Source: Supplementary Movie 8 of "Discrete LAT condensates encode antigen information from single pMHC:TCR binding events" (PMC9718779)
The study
The authors place living primary mouse CD4+ T cells (AND T cell receptor) on a glass-supported lipid membrane that stands in for an antigen-presenting cell. They image single antigen (pMHC) molecules binding T cell receptors together with the membrane signalling protein LAT.

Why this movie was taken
It follows antigen binding, LAT and an activation reporter in the same cell. The cell expresses LAT(G135D)-eGFP, a LAT point mutant; the membrane carries MCC agonist pMHC labelled with Atto647, and ICAM-1 for adhesion. (The main text cites this movie beside experiments with a weaker peptide, T102S; the movie's own description says MCC.) Left, red: pMHC; in the paper's long exposures, bound pMHC appears as spots and free pMHC as diffuse background. Middle, green: LAT. Both are TIRF, at the cell-membrane contact. Right, magenta: NFAT reporter, by epifluorescence; its distribution between cytosol and nucleus is the activation readout. Printed clock 00:00 to 03:36, apparently min:s, about 3 s per frame. Scale bar 5 µm.

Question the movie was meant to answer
How do the pMHC, LAT and NFAT signals each behave over time in one cell, and does the NFAT distribution change?

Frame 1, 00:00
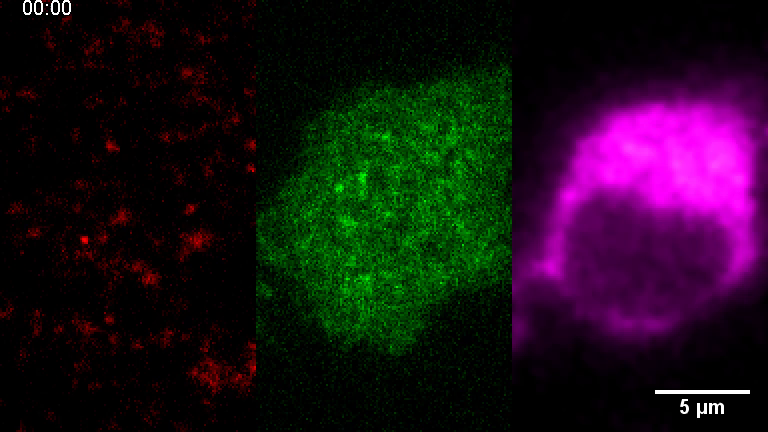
The T cell rests on a membrane that stands in for an antigen-presenting cell, its integrin LFA-1 presumably gripping ICAM-1 while its receptors sample MCC-pMHC. From other work, a bound receptor is phosphorylated by Lck and recruits ZAP-70, which phosphorylates LAT. LAT then gathers Grb2, SOS and PLCγ1 into condensed assemblies. PLCγ1 triggers calcium release, calcineurin dephosphorylates NFAT, and NFAT enters the nucleus. G135D sits beside the tyrosine that docks PLCγ1 (Y136 in mouse), and is known to speed that normally slow phosphorylation, so the mutant may weaken a delay that helps T cells reject weak ligands. The movie can test how binding, LAT clustering and NFAT movement relate in one cell.

At the start the cell is already attached but not activated by the NFAT criterion: the reporter fills the cytoplasm, massed to one side of the nucleus and thin around the rest, and the nucleus is largely empty of it. LAT covers a broad, spread contact almost evenly, with a few small brighter grains that could be pre-existing clusters, submembrane vesicles or noise. pMHC is mostly blurred patches, as expected of freely diffusing ligand, with a few compact spots that may be bound receptors; one frame cannot show whether they persist.

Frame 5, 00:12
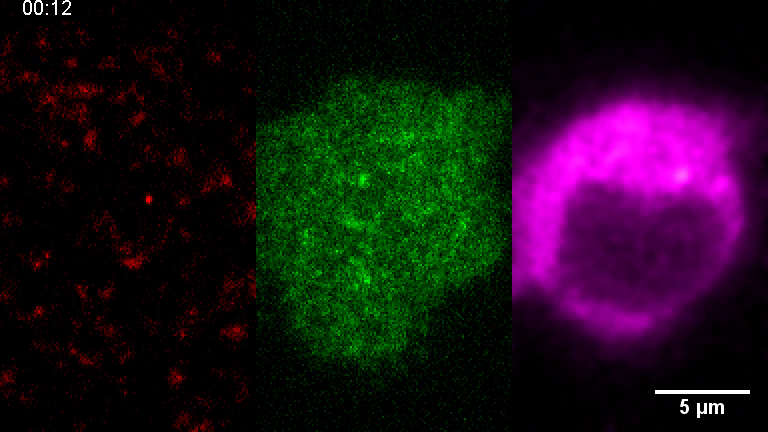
The cell is still searching rather than visibly activated, and its main action is mechanical: it shifts its body over the adhesive membrane. Cytoplasm thickens along one flank of the nucleus and beneath it, while the opposite upper corner thins and rounds. The LAT contact pulls back at that corner and extends modestly elsewhere, probably through actin remodelling on ICAM-1. NFAT moves with the cytoplasm but stays out of the nucleus, so the change is redistribution, not import.

One compact pMHC spot beneath the cell holds almost the same place at 00:00 and 00:03, then is gone by 00:06. That fits a brief receptor engagement, ended by unbinding or bleaching. The later compact spots lie micrometres away, so they are probably different molecules. No LAT cluster clearly grows at any of them.

At least one LAT grain stays put in every frame, which argues against noise for that one. It was there from the start, so it does not show a new response to antigen.

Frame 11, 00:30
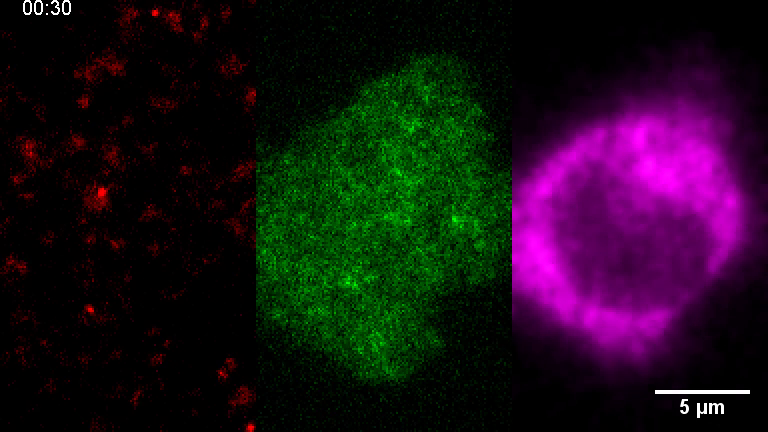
The T cell may be making its first local antigen response, though the evidence is weak. One compact pMHC spot stays within about half a micrometre from 00:12 to 00:21, as expected of a receptor-bound ligand, and is gone by 00:24. LAT gathers close to it from 00:18 to 00:24, about half again as bright as the membrane around it, and fades by 00:30. Stepwise phosphorylation by receptor-bound ZAP-70 could explain a delay of seconds, but with wild-type LAT in another movie of this study a clear assembly formed only about 40 s after its ligand was first held. LAT grains of similar strength also brighten here well away from compact pMHC, so the pairing may be chance. A second pMHC spot persists from 00:21 to 00:30 without an obvious new LAT cluster beside it.

NFAT remains mostly outside the nucleus, but the nuclear area brightens by roughly a quarter between 00:12 and 00:30 while the cytoplasmic cap thins and shifts to one side. The first import could do this, and so could cytoplasm moving over or under the nucleus. The LAT contact extends on the same side and withdraws from the neighbouring flank, suggesting continued crawling.

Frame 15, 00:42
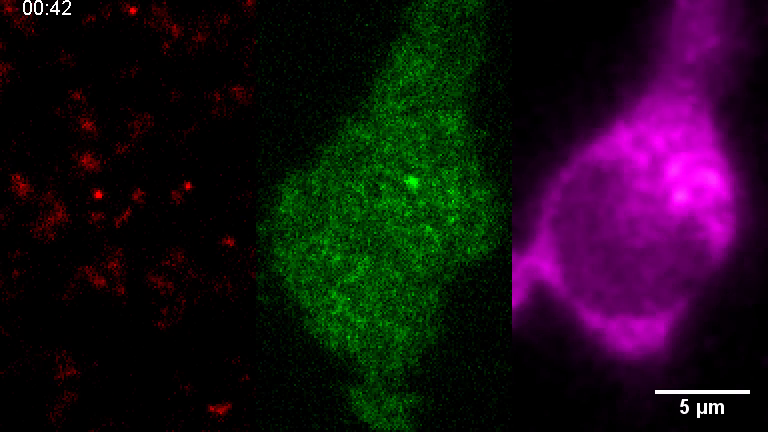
The T cell has made a longer-lived LAT assembly while still crawling. It gathers near the middle of the contact by 00:33, holds its place and stands out most at 00:42, nearly twice as bright as the membrane around it, unlike the earlier patch that faded. Its trigger is not visible: no compact pMHC sits on it, and the nearest is well over a micrometre away, so the ligand may have unbound or bleached earlier, or the spot may be a LAT vesicle. A pMHC spot on the opposite side of the contact dims by 00:36, when a weaker LAT grain brightens where it had been. Two others settle in, one on the left from 00:30 and one on the right from 00:33, and both last to 00:42 without a clear cluster, so LAT does not reliably follow this soon.

Meanwhile the cell elongates, probably by actin-driven protrusion on ICAM-1. One arm carries cytoplasm and NFAT, while the opposite LAT-bearing extension has little NFAT, suggesting a thin sheet. The nuclear area is still darker than the cytoplasm but slightly brighter than at 00:30, again either early import or overlying cytoplasm. Continued movement suggests that no calcium-driven stop has taken hold.

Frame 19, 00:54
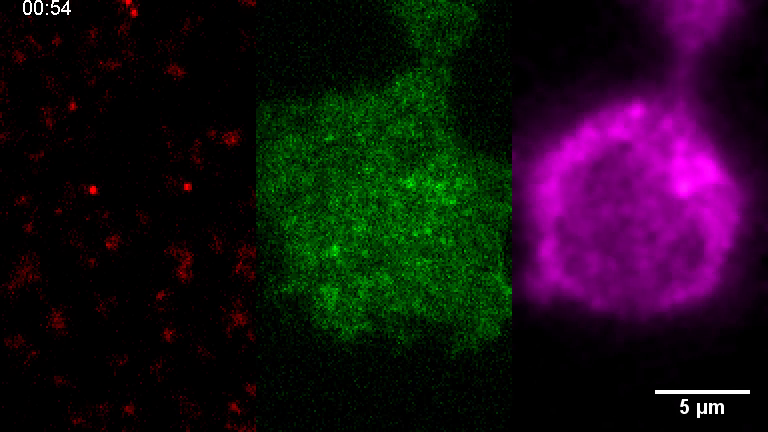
The T cell is now rounding up and changing direction, while LAT gathers at a held antigen. The lower extension and the side arm withdraw, the upper arm narrows to a neck, and the LAT contact widens on both flanks. The contact area barely changes overall, so this is redistribution rather than net spreading.

Two compact pMHC spots, present since 00:30 and 00:33, last the whole interval, the right-hand one almost motionless, so both ligands are probably receptor-bound. LAT brightens at the right-hand spot from about 00:48, some 15 s after the ligand settled, and is still there at 00:54, beside the dimmer remains of the earlier assembly. The other ligand has no clear cluster, while another LAT patch brightens in the lower left without visible pMHC. Binding and LAT assembly still match only partly.

NFAT spreads into a rim around the nucleus. The nuclear area remains darker than the rim, but it is about 70% brighter than at 00:12 and reaches roughly 60% of the brighter cytoplasm. That could be early import, though cytoplasm spread over and under the nucleus as the cell rounds could add the same haze, so import is not established.

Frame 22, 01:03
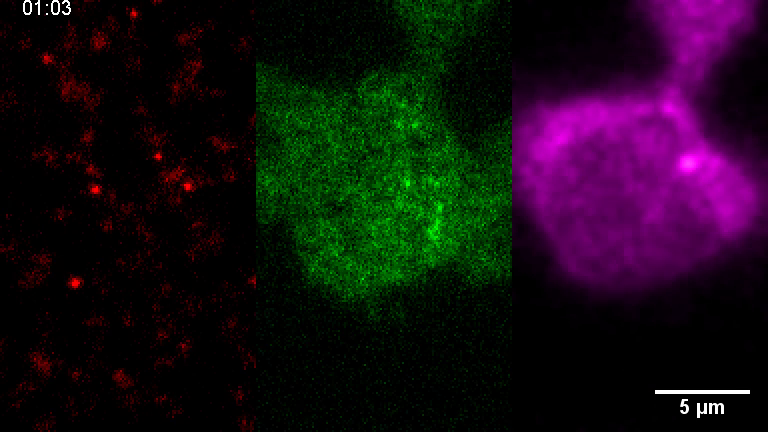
The T cell keeps shifting over the membrane. Its lower LAT margin withdraws by about 2 µm while the contact reaches further to the upper left, and a cytoplasmic lobe bulges to the right. The upper arm regains cytoplasm, yet its LAT dims, so it has probably lifted partly off the membrane.

The two long-held pMHC spots persist almost in place despite this movement, now for about 30 s, fitting stable receptor binding, although ligand stuck to the support could look similar. From other work, MCC-pMHC stays on this AND receptor for about 54 s on average [PMC3701909], so such dwells are expected. LAT remains grainy near the right-hand ligand, and its strongest new gathering, by 01:03, lies 1–2 µm below it. That could be displaced LAT or a separate assembly. The left ligand, and another that appears lower down by 01:00, have no clear cluster.

NFAT's rim thins along the withdrawing flank, lowering contrast with the nucleus. The interior does not brighten further in these seconds, so cytoplasmic redistribution explains this change better than import.

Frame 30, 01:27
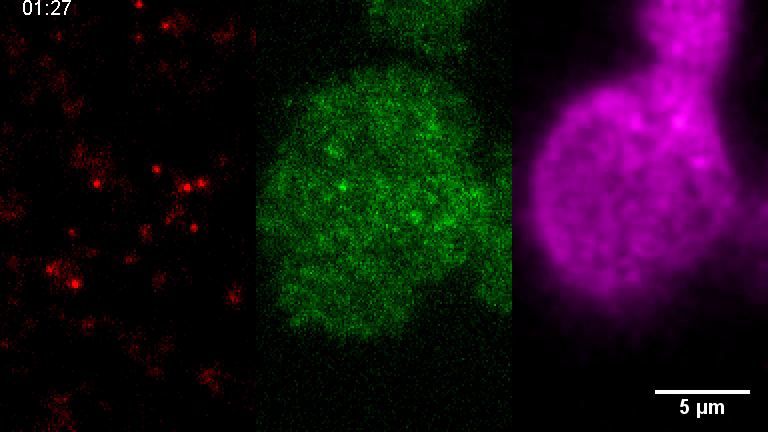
The T cell now rounds up over a widening, more circular contact, whose area grows by about 15%. Its cytoplasm withdraws from the right lobe, leaving a LAT-bearing sheet nearly empty of NFAT, while the lower contact extends by about 2 µm. LAT is absent beneath the broadening NFAT-filled neck, so that part has probably lifted off the membrane. The cell is therefore spreading as well as shifting.

Antigen binding builds: both long-held ligands remain almost in place, now for nearly a minute, and the lower one has lasted since 01:00. More compact spots have joined the right side by 01:27. LAT gathers about half a micrometre from the left ligand from 01:18 and stays there to 01:27, over half again as bright as its surroundings. It appears some 48 s after that ligand was first held, close to the lag seen with wild-type LAT in another movie of this study, so this is a plausible late assembly. Another LAT patch lasts over much of the interval without compact pMHC on it.

NFAT's nuclear shadow fades further as the interior brightens gradually. Import could explain it, but rounding also stacks cytoplasm over the nucleus, and no nuclear excess is visible yet.

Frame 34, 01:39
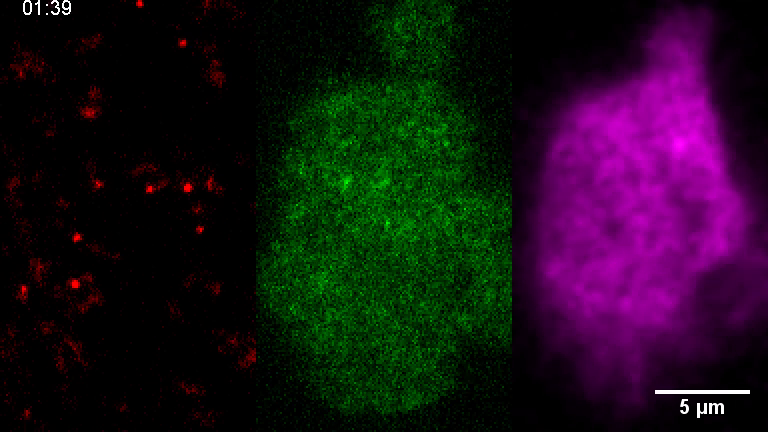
The T cell now spreads quickly. Its lower LAT margin advances steadily, by about 4 µm in 12 s, and fills the notch toward the right-hand sheet, a speed fitting actin-driven protrusion; the contact area grows by about a fifth. The upper arm shortens as its cytoplasm apparently drains into the body, while NFAT reaches only thinly into the new sheet. Spreading fits rising calcium and actin signalling, though neither is measured.

The long-held antigens remain, including the right-hand and lower ligands, and another stays nearly fixed from 01:30, so several receptors are probably engaged together. LAT stays gathered about half a micrometre from the left ligand, now for about 20 s, strengthening the case for late assembly there. The right-hand ligand still lacks a clear cluster, and the central LAT patch has dispersed by 01:33.

NFAT's rim disappears from about 01:33, leaving a mottled reporter with no distinguishable nuclear shadow. Import may be under way, but flowing cytoplasm could also cover the nucleus; no nuclear excess has appeared.

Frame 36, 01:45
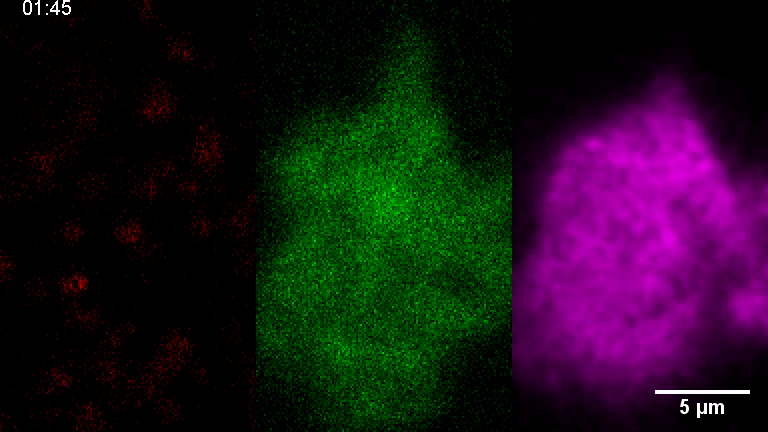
The T cell keeps spreading and gathering in its rear. The upper arm's NFAT-filled cytoplasm shortens by about 3–4 µm in 6 s, while the body fills out downward and NFAT enters the right-hand sheet that was nearly empty at 01:39. The cell is therefore probably pushing cytoplasm into its newly adhered areas, driven by contraction of the arm, rather than becoming a still, symmetric contact.

Several ligands remain compact and nearly fixed through 01:42, including the left- and right-hand ones, so antigen engagement continues. Their loss of sharpness at 01:45 is not mass unbinding: focus has shifted, and blurred signal remains at several of the same places, clearest at the lower left. LAT's broad central brightening in that frame is therefore not safe evidence of a new assembly. The LAT gathering near the left ligand was already weaker at 01:42, which may mean it was dispersing.

NFAT remains mottled across the body, with neither a nuclear shadow nor a nuclear excess, so import is still unproven.

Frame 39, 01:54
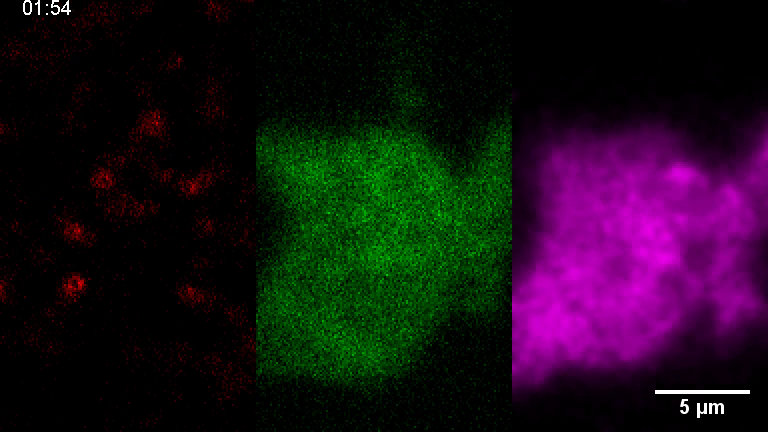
The T cell finishes pulling in its old arm. NFAT-filled cytoplasm withdraws by a further 2–3 µm, and by 01:51 only a faint LAT-bearing strand and a small knob remain, probably membrane still stuck to ICAM-1. The lower LAT margin also withdraws, by about 2 µm after 01:48, while another extension grows at the upper right. The contact shrinks overall, so spreading has given way to remodelling.

Antigen engagement has become multiple. With focus restored, about eight compact pMHC spots lie in nearly the same places at 01:48 and 01:51, including two at the lower left already visible as blurs at 01:45, so those ligands stayed in place. A close pair joins on the lower right at 01:51. Small LAT grains appear, but the clearest lie over 2 µm from compact pMHC.

NFAT shifts toward the lower left. Brief bright spots beside the right-hand sheet are probably locally thickened cytoplasm, and no bounded nuclear excess appears.

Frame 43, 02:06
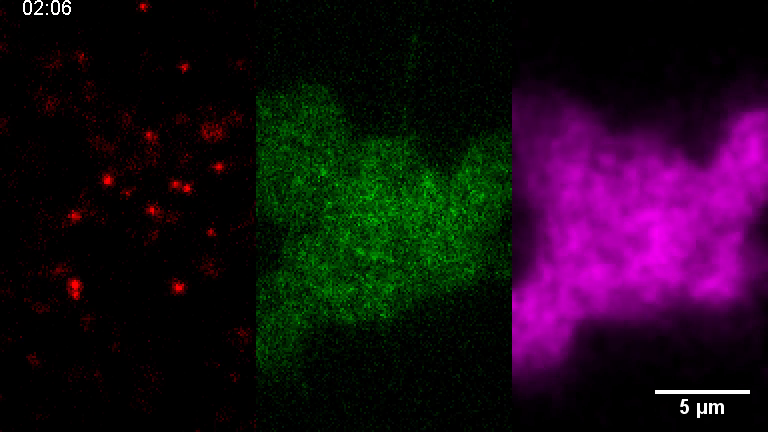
The T cell is still crawling as it holds many antigens, and its contact keeps shrinking, by about a tenth. Its lower LAT margin withdraws by about 2–3 µm, while a new lobe advances by about 2 µm at the upper left from 02:00. NFAT-bearing cytoplasm follows, filling the upper right arm and closing the gap to the right-hand sheet.

About ten compact pMHC spots stay almost fixed from 01:57 to 02:06, and the lower-left pair draws closer together. LAT brightens beside the close pair on the right, clearest at 02:06, probably a small assembly; most other spots still have none. However, two equally fixed spots lie outside the LAT contact, so immobility alone does not prove binding. They may be stuck to the support or, as the arm once lay nearby, held by membrane left behind.

NFAT brightens most in a central patch about 3 µm wide. This is a candidate for nuclear accumulation, but it has no nuclear outline, and stacked cytoplasm could produce it.

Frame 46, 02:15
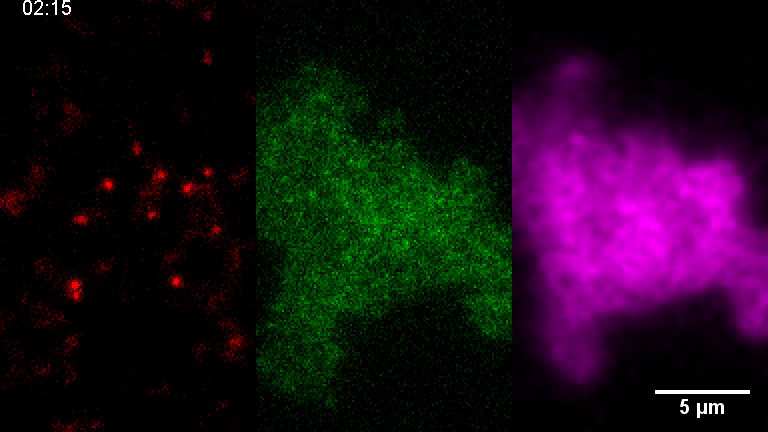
The T cell keeps exploring while many receptors stay engaged. It pulls in the NFAT-filled upper right arm by about 2–3 µm, mostly by 02:12, and sends a new LAT-bearing lobe to the lower right, which cytoplasm enters by 02:15. The left extensions also advance by about 1–2 µm, while the lower margin between the lobes withdraws. Competing protrusions suggest that no lasting stop signal has taken over.

Most ligands under the cell stay almost fixed, including the lower-left pair. On the right, one member of the close pair shifts or is replaced from 02:09, and LAT's gathering there is no longer distinct, so that assembly was brief. An off-cell spot I thought might be stuck to the support disappears from its place by 02:12, with another about 1.5 µm away, so it was not permanently fixed.

NFAT's central patch outlasts the arm's withdrawal, modestly strengthening the case for nuclear accumulation. It still lacks a nuclear outline, and thicker central cytoplasm remains possible.

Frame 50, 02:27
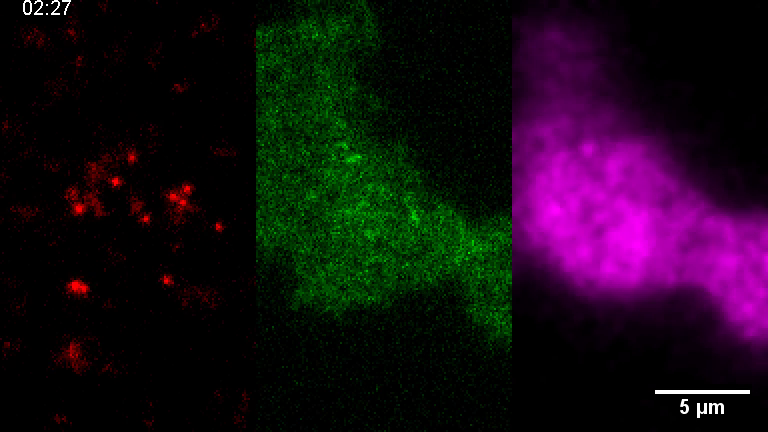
The T cell repolarizes again: it pushes a broad LAT-bearing sheet to the upper left by more than 3 µm, while the lower-left lobe retracts by about 4–5 µm and the old upper right arm merges into the flank. NFAT is dim in the new sheet, so it is probably thin, but the right-hand lobe stays thick with cytoplasm.

Ligands on the right close from separate spots into a tight group by 02:21, with three distinguishable at 02:27, and the lower-left pair nearly merges. The lower-right ligand creeps about half a micrometre inward, perhaps because actin flow drags bound receptors. The long-held right-hand ligand behaves differently: the contact edge withdraws as far as it by 02:24–02:27, yet it does not move, so it may be anchored to the support rather than carried by a receptor. A LAT grain lasts from 02:18 to 02:27, elongating at the end, yet its nearest compact pMHC is about 1.5 µm away. It could be an assembly that outlived its ligand, a vesicle or a membrane fold.

NFAT's central patch broadens into a rounded mass about 7 µm wide, a more plausible nuclear size than the earlier 3 µm patch. Import looks likelier, but the equally rounded cell body could produce this, and the right-hand cytoplasm remains bright.

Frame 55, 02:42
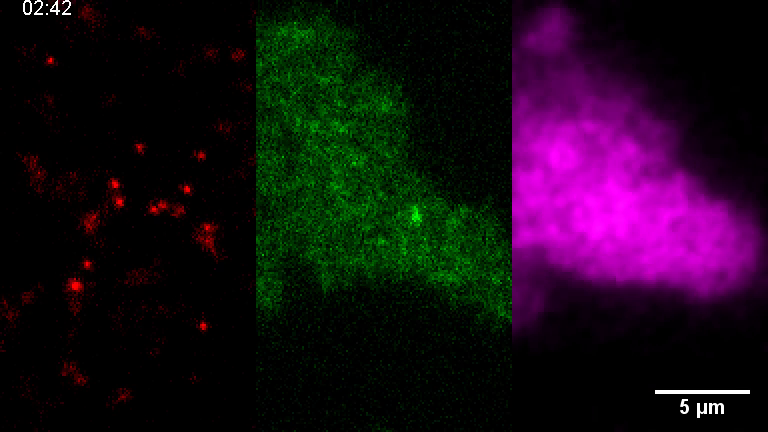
The T cell now shows one of its clearest pairings of antigen and LAT. A LAT grain already faint at 02:27 brightens from 02:33 to nearly twice its surroundings and stays nearly fixed through 02:42. A pMHC ligand lingers about 0.5–0.8 µm away, with two compact spots within half a micrometre by the end. This probably is an assembly sustained by nearby receptors, though the two signals do not overlap exactly. The older LAT grain, still far from compact pMHC, persists to 02:39 and then fades.

Some antigen moves with the cell: the lower-right ligand creeps another 0.7 µm inward before disappearing by 02:42, fitting actin drag, and the lower-left pair separates. By contrast, the long-held right-hand and lower ligands stay put even when the contact edge withdraws to them around 02:36, on opposite flanks. They may be stuck to the support, or held by membrane too thin to show LAT, so their long dwell is weak evidence of receptor binding.

The right lobe's NFAT-filled cytoplasm pulls back by about 2 µm, leaving LAT-bearing membrane beyond it, while the upper right margin advances. NFAT's rounded mass loses its outline and merges with that cytoplasm, so I gave its nuclear size too much weight. Still, no nuclear shadow returns despite repeated reshaping, which favours partial import over cytoplasm merely covering the nucleus, without proving it.

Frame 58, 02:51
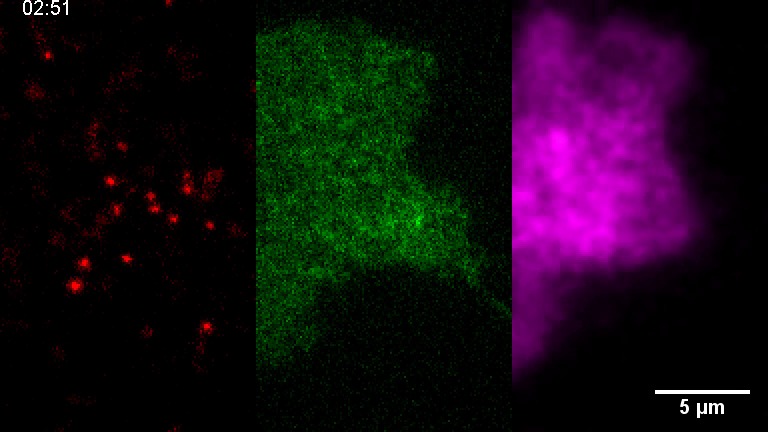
The T cell swings its polarity again, pulling in the right lobe while advancing elsewhere. NFAT-filled cytoplasm there withdraws by about 3 µm, leaving a thin LAT-bearing strand that is probably a retraction fibre still held on ICAM-1. The upper right margin spreads by 4–5 µm, mostly after 02:48, and the lower-left lobe regrows by 2–3 µm.

The paired LAT assembly is weakening: it stays bright at 02:45, dims by 02:48 and is less sharply bounded at 02:51, although several compact ligands remain within about 1 µm. Continued nearby binding therefore does not keep it intact, and with wild-type LAT in another movie of this study an assembly likewise faded while its ligand stayed. About ten other compact spots hold their places or creep, including the lower-left pair and one that joins the lower margin at 02:45 and moves half a micrometre inward. Another stays fixed just outside the retracting lobe, so it may not be receptor-bound.

NFAT is now brighter centrally than in either new lobe, but thin lobes would look dim anyway. No nuclear outline or shadow appears, so partial import remains likely but unproven.

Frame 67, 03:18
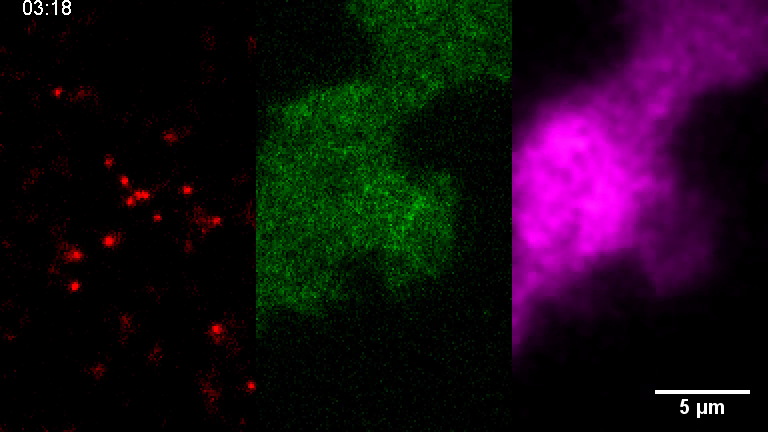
The cell now gives its strongest evidence of NFAT entering the nucleus, and so of activation. By 03:18 NFAT forms a rounded mass about 7 µm across, cut by the field edge, with a sharper border against a dim arm and lobe, and over twice as bright as they are. At the start, a dark nucleus sat in brighter cytoplasm. Calcineurin acting on NFAT would explain the reversal, but calcium and the nucleus are unlabelled, and thick central cytoplasm could add to it. A bright NFAT focus at the arm's base from 02:54 to 03:12 is too small to be a nucleus, and is probably thickened cytoplasm.

Activation has not halted crawling: the upper right arm advances by more than 4 µm while the upper left margin withdraws. The retraction fibre shortens, and by 03:18 a thin LAT-bearing lobe spreads at the lower right.

About ten compact ligands remain under the cell, some within half a micrometre of their earlier places, so antigen engagement is probably sustained. Two spots need caution: the long-held right-hand one lies just outside the LAT contact from 02:57 to 03:12, and the long-held lower one is at or beyond the edge from 03:03 to 03:12. Both stay put until the cell covers them again, so they may be stuck to the support, whereas the long-held left ligand stays beneath the cell and creeps inward. LAT stays broadly enriched on the right, and a loose patch there lasts from 03:03 to 03:15 within a micrometre of several ligands.

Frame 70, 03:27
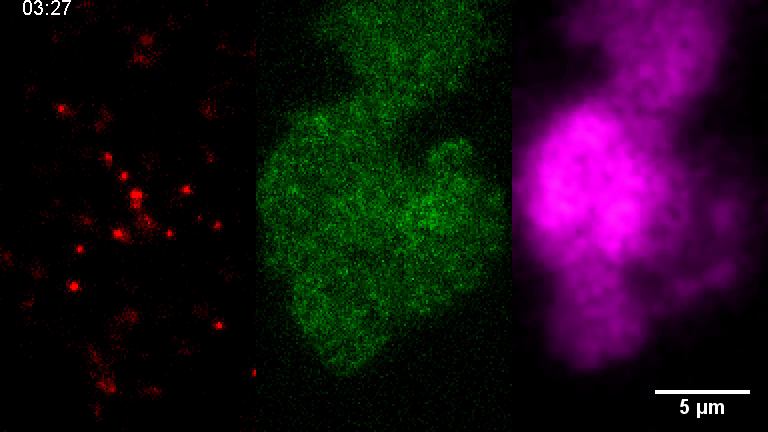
The T cell keeps reshaping around a mass that now looks more like an NFAT-filled nucleus, strengthening the case for import. NFAT's rounded mass stays about 7 µm across and nearly in place, and its left border becomes visible as cytoplasm there withdraws. A new lower lobe pushes out from 03:21 and fills with cytoplasm by 03:27. NFAT there stays much dimmer than in the mass, although nuclear depth could still exaggerate the contrast.

The LAT contact advances by about 3 µm below and 2–3 µm to the right, while the lower-left lobe and the arm's outer flank withdraw. Crawling therefore continues despite probable activation.

Most ligands remain compact and nearly fixed. One at the upper left creeps about 0.9 µm inward as the contact edge retracts, supporting coupling of bound receptors to actin. LAT stays enriched around several right-hand ligands; a grain there at 03:24 is no longer distinct at 03:27, so broad enrichment outlasts individual brightening.

